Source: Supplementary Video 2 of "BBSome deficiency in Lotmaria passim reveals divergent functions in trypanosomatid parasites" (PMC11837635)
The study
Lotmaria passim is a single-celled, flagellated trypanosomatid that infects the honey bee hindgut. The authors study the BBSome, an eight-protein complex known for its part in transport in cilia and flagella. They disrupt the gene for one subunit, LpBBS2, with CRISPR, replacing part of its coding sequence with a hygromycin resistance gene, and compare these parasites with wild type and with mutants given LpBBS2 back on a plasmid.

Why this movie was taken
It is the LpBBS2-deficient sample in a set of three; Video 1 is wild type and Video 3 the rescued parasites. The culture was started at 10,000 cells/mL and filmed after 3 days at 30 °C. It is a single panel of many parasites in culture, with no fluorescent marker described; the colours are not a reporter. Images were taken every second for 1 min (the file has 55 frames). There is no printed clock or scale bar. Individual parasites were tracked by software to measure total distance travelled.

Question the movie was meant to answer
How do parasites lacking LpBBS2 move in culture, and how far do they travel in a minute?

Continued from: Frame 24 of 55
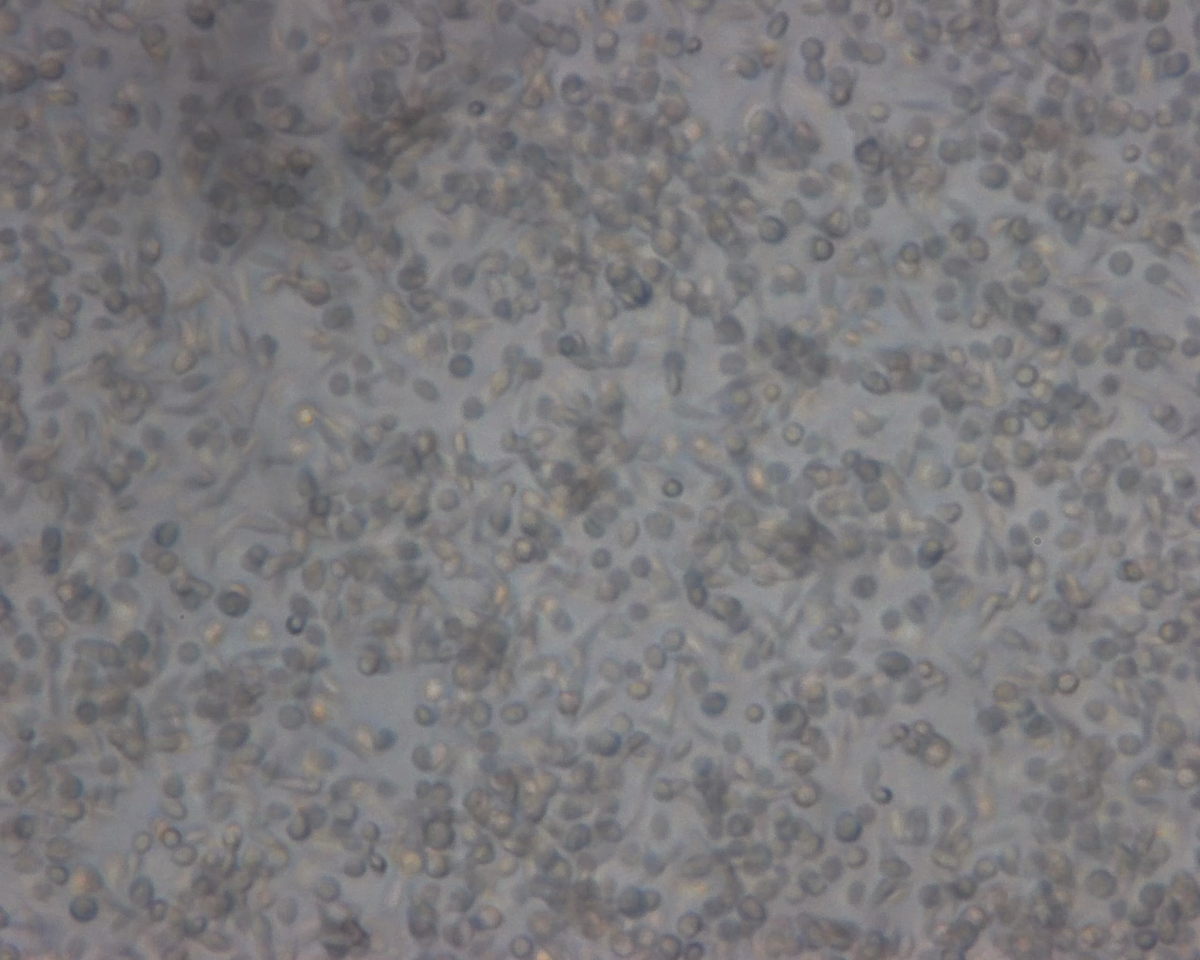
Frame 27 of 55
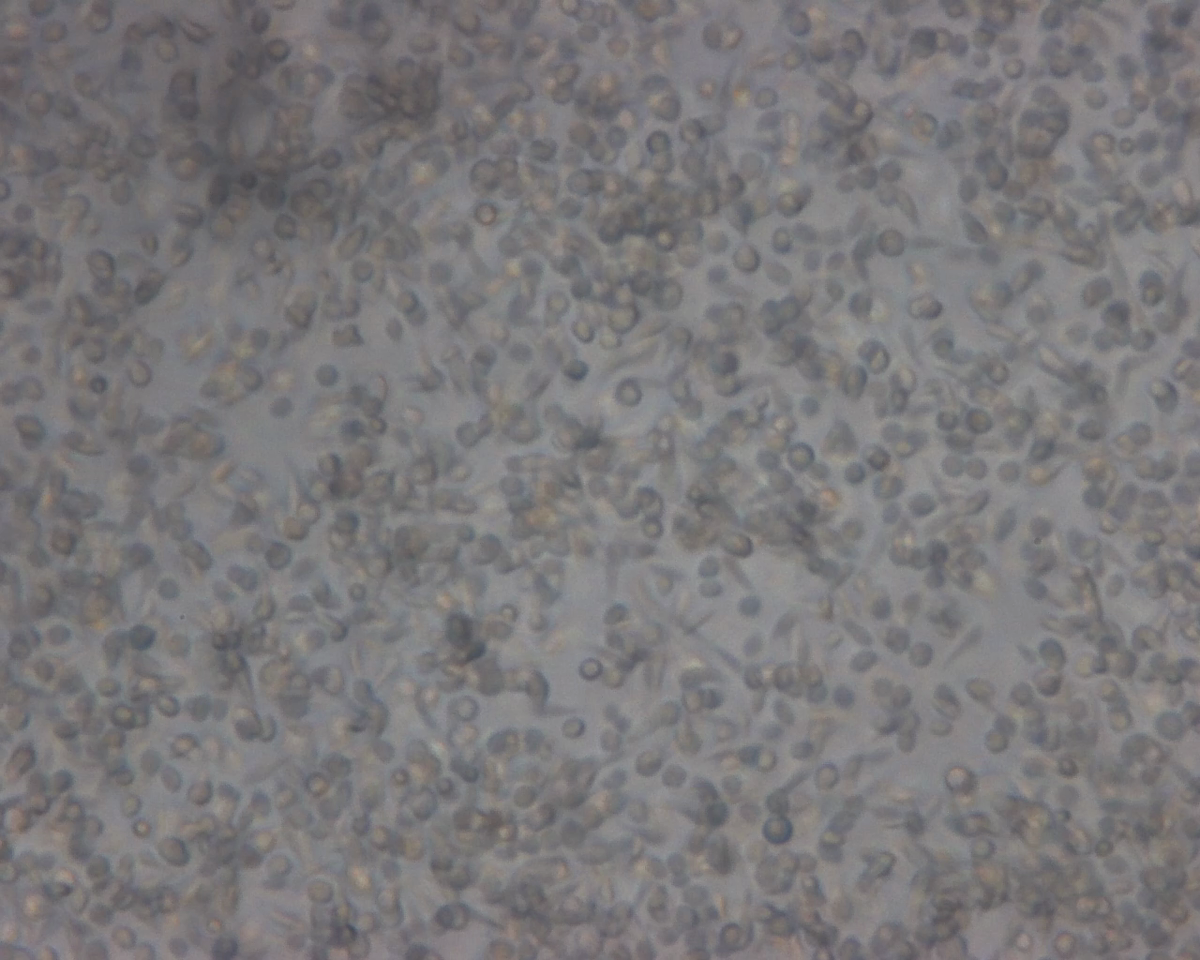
The mutants' attached groups keep remodelling while free cells swim on, and one group now nearly vanishes. The cluster right of centre has a compact, lobed core a second into the interval, then shows slender bodies fringing it, and in the last second loses most of that core, leaving a few rounded cells beside open fluid. Cells pulling free on their own flagella could disperse a small cluster that quickly, which would make adhesion weak and reversible. But it has loosened and re-formed before, and rotation or sinking out of focus would look similar, so its return or absence will be informative.

The larger clump below it stays within about a cell width, and a clump left of centre does likewise while its core tightens and darkens. Adhesion is therefore not failing across the culture. The slender mutants and most round ones are again redistributed each second, so propulsion without LpBBS2 shows no visible decline by mid-movie.

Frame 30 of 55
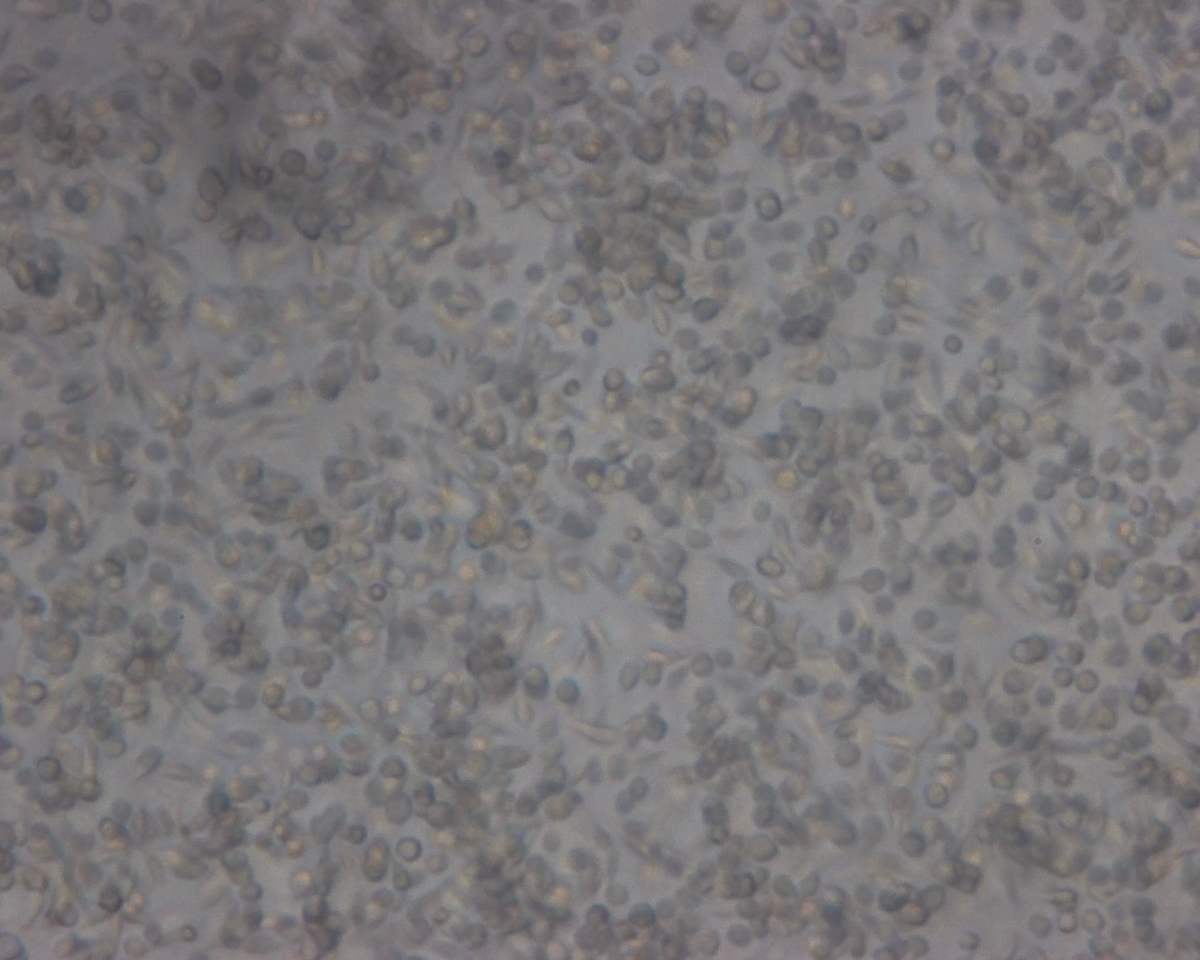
Attachment among the mutants outlasts the apparent break-up I flagged: a dark, compact group is back a second later, almost where the cluster right of centre had nearly vanished, and it stays within about a cell width for the next two seconds. If it is the same cluster, turning or shifting through focus explains the brief loss better than dispersal and reassembly within a second, although new cells could have gathered there.

Neighbouring groups change on their own schedules. The larger clump below tightens into a dense core and then opens until separate rounded cells show, while the clump left of centre becomes lobed, then ragged, then compact again, shifting only about a cell width. This lack of synchrony points to local forces, probably beating flagella within each group and passing swimmers, rather than a common focus change or current.

Most free mutants still change places every second, so propulsion continues. Clumped cells, slow round cells and fast swimmers therefore coexist, and average distance would blend all three.

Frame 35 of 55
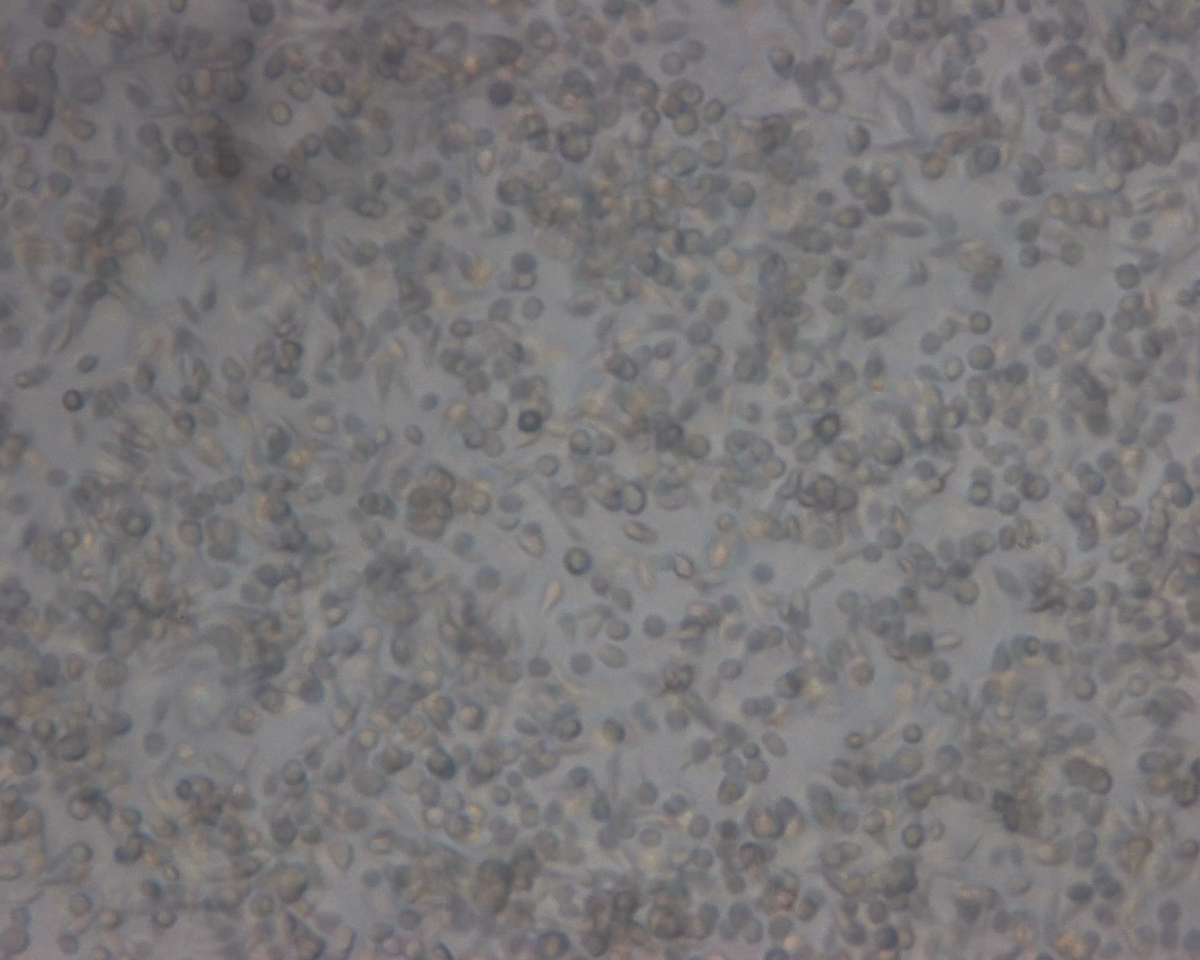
Small attachments among the mutants may be shorter-lived than the large clumps. In the open fluid below centre, a knot of a few parasites creeps about a cell width over three seconds, while its outline reduces to a stacked pair of round cells. Something resembling that pair then moves faster, more than a cell width per second, and by the end only one dark-rimmed round cell lies along its path. Separation would explain this, with fewer opposed flagella and less drag freeing the remainder to travel, but tilting, cells leaving focus or a swap with another parasite could look the same.

The two groups right of centre now diverge. The upper one, which had briefly vanished, is compact again for two seconds and then loosens and drifts away from its neighbour, so its later identity is uncertain. The larger clump below darkens and then opens into visible rounded cells while staying within about a cell width. The clump left of centre shifts about one or two cell widths, so attachment slows travel without anchoring groups completely. Slender mutants and most round ones continue to be redistributed each second, so motility without LpBBS2 remains sustained.

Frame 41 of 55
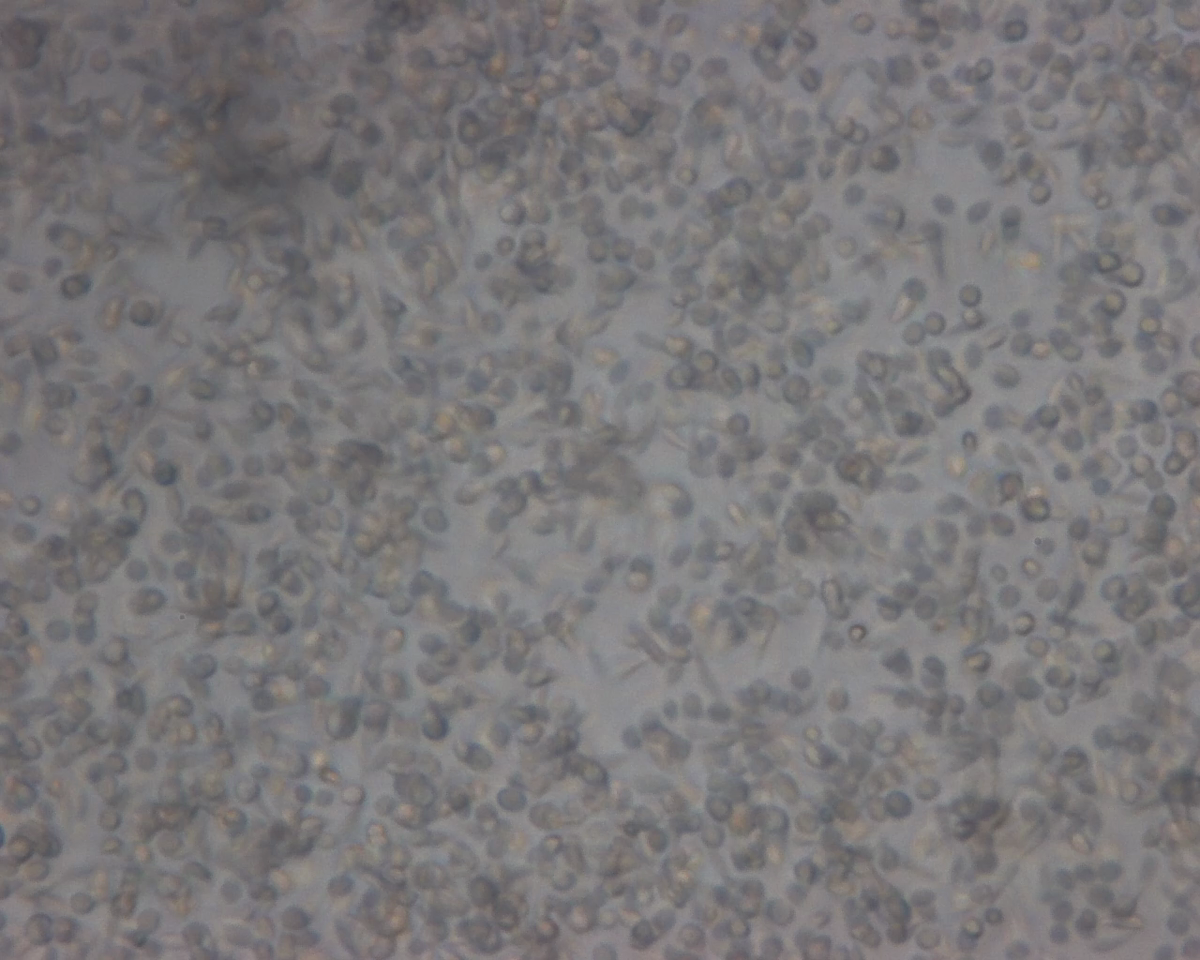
Most free-swimming mutants still redistribute at every one-second step, yet the crowd keeps its coarse arrangement over these six seconds. Single round and slender parasites enter, cross and leave the open fluid below centre, and its edges change each second, but it stays a sparse patch, with roughly a fifth to a third less cell cover than the field around it. My early note that gaps open and fill in different places therefore holds for small gaps, not this larger one. Cells that turn often, exchange evenly across the patch's margin, or hardly swim at all could leave density uneven for this long. Total distance, the quantity tracked here, would not separate these cases.

The larger clump right of centre outlasts its own remodelling: it tightens into a dark core over about two seconds, spreads into a broad loose group over the next two, then is compact again within about two cell widths of its start. This strengthens the case for flexible, lasting attachment, though passing neighbours may account for some of the spread.

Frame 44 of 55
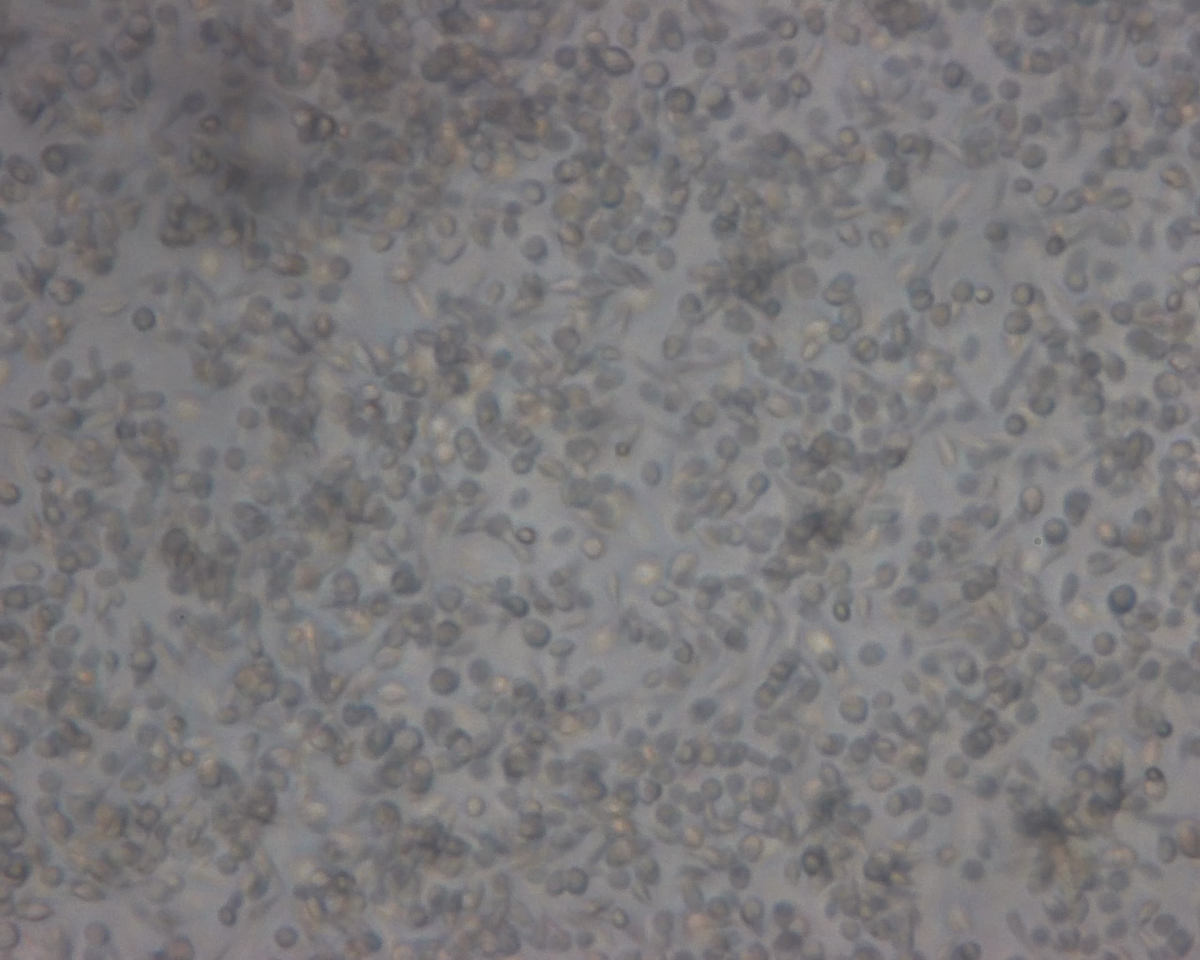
The mutants' attached groups are being towed as well as reshaped. Toward the lower right, one clump creeps steadily the same way, roughly a cell width per second, and gains a dense core by the end. On the opposite side, a rosette-like group with slender bodies radiating from its centre becomes ragged, then compact and lobed, while shifting about two cell widths the other way. Unequal flagellar pull within each group would explain such slow, independent travel, though passing swimmers could add pushes. The larger clump right of centre stays within about a cell width, so its pulls probably nearly cancel.

The dark group near the centre shifts, then can no longer be recognised after two seconds; dispersal and sinking out of focus both remain possible.

Most free mutants still change places every second. Slender and round cells move into parts of the open fluid below centre, but on average it stays somewhat sparser than the field. Propulsion continues, and swimmers can enter the sparse region without filling it.

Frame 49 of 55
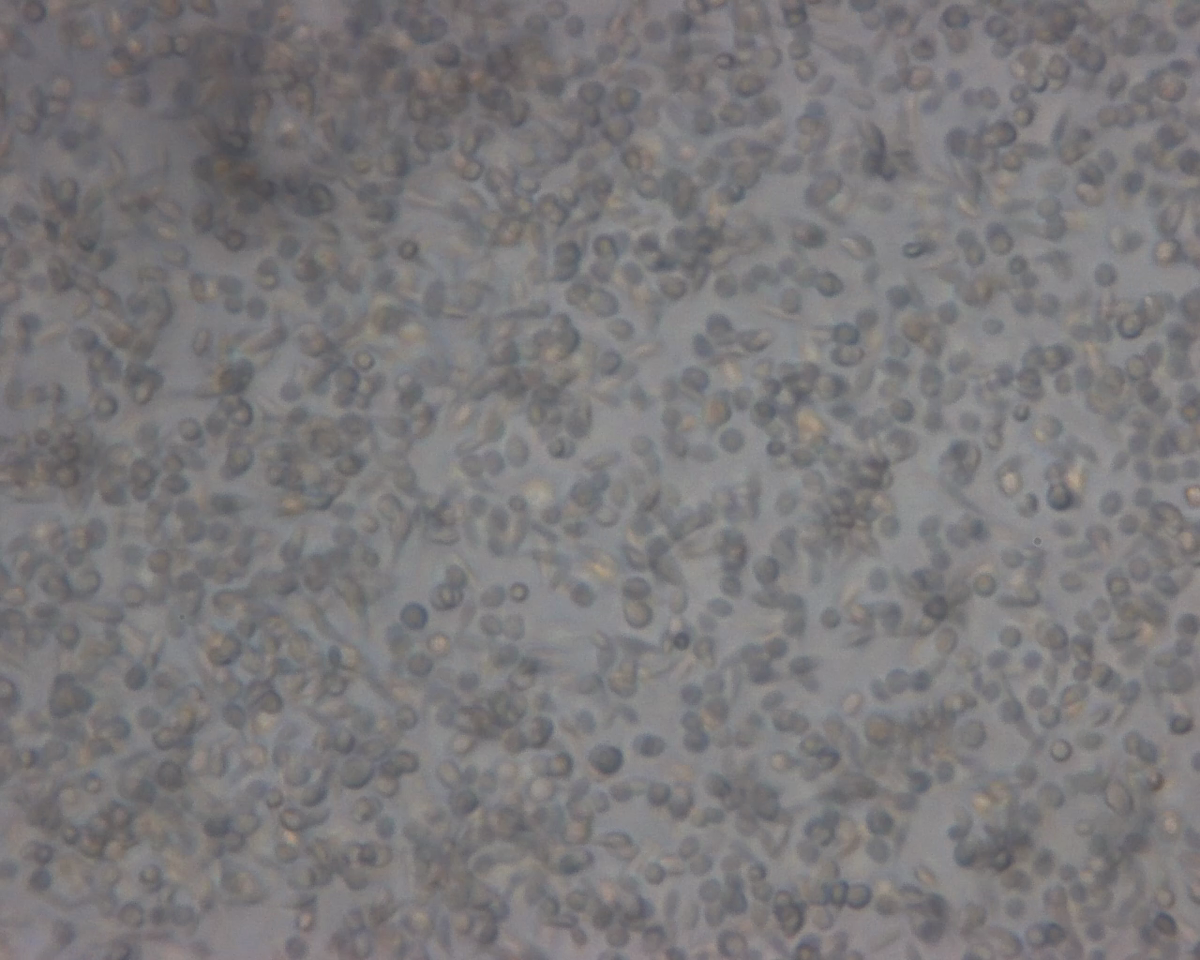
The attached mutants still generate or receive enough force to be towed, but the direction is not fixed. The lower-right clump holds within about a cell width for two seconds, then travels roughly two cell widths toward the middle of the field over the next three, as a dark, ragged group. A change in the balance of flagellar pulls, through beating, rearrangement or cell exchange, could explain this, as could pushes from passing swimmers. The larger clump right of centre loses its dense core almost at once, shows it again two seconds later, and ends as a loose group with bodies splayed outward, all within about two cell widths, again favouring flexible attachment over dispersal.

Most free parasites still change places every second, so motility without LpBBS2 continues late in the movie. The open fluid below centre is less distinct by the end: cells have moved into its older part while open spaces remain to one side. Swimmers therefore do mix the crowd at this coarser scale, but over many seconds rather than within one.

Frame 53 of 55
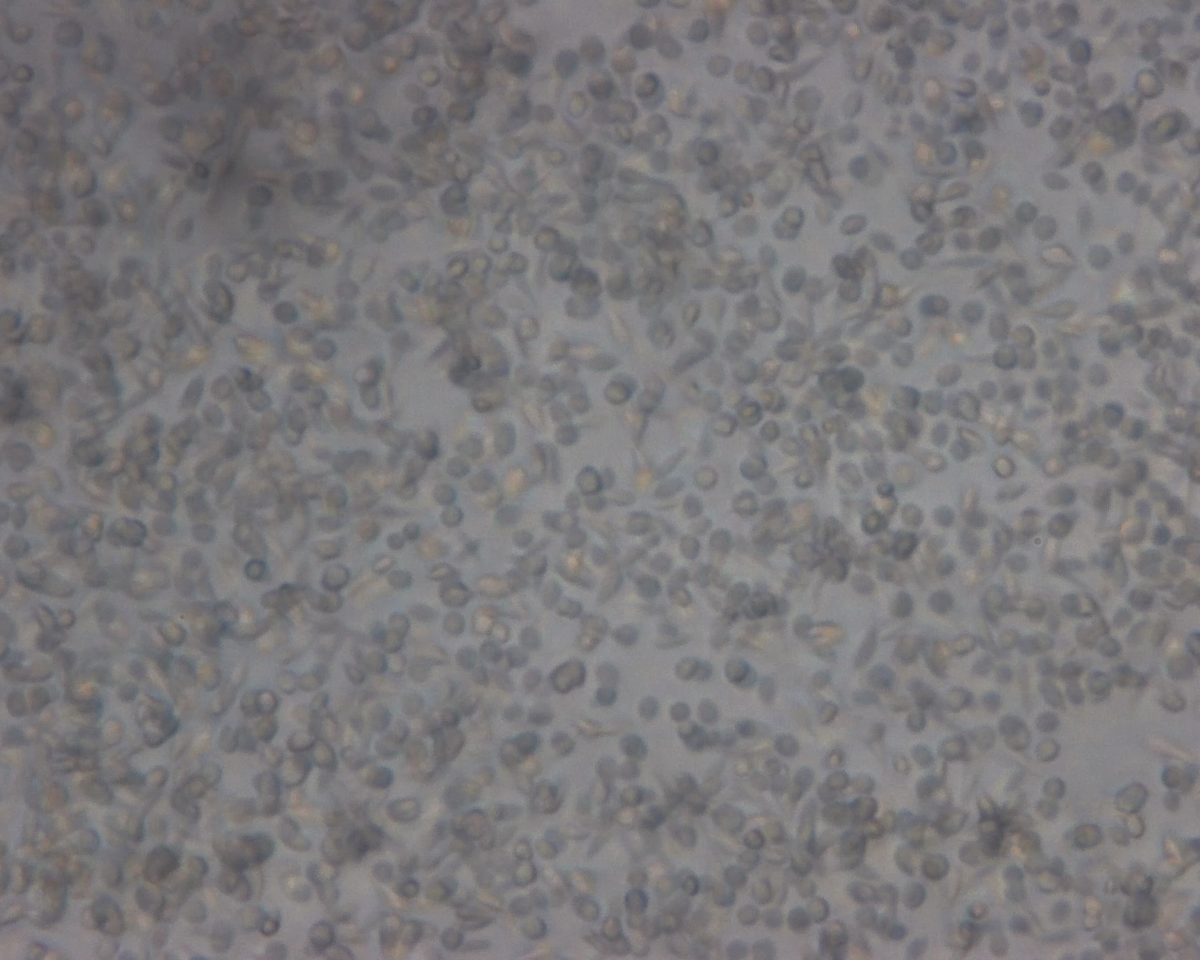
The LpBBS2-deficient parasites are still swimming near the end of the minute: slender cells and most round cells are rearranged at every one-second step, with no visible sign of flagellar failure. Not all cells share in this. One large dark-rimmed round cell below centre keeps its place across a one-second step while its neighbours change, as a weakly beating or non-swimming parasite would.

The attached groups again move independently. The lower-right clump stops its run toward the middle, staying within about a cell width and ending as a dark core with slender bodies radiating from it. A loose clump left of centre shifts about a cell width outward in the first second and then can no longer be followed with confidence.

The group right of centre also shows splayed bodies around its core by the end. Such rosettes would fit adhesion through flagella, but the contacts are unresolved. Overall, parasites lacking LpBBS2 remain motile, but with a slow, rounded fraction that is not apparent among the mostly slender wild-type and rescued cells.

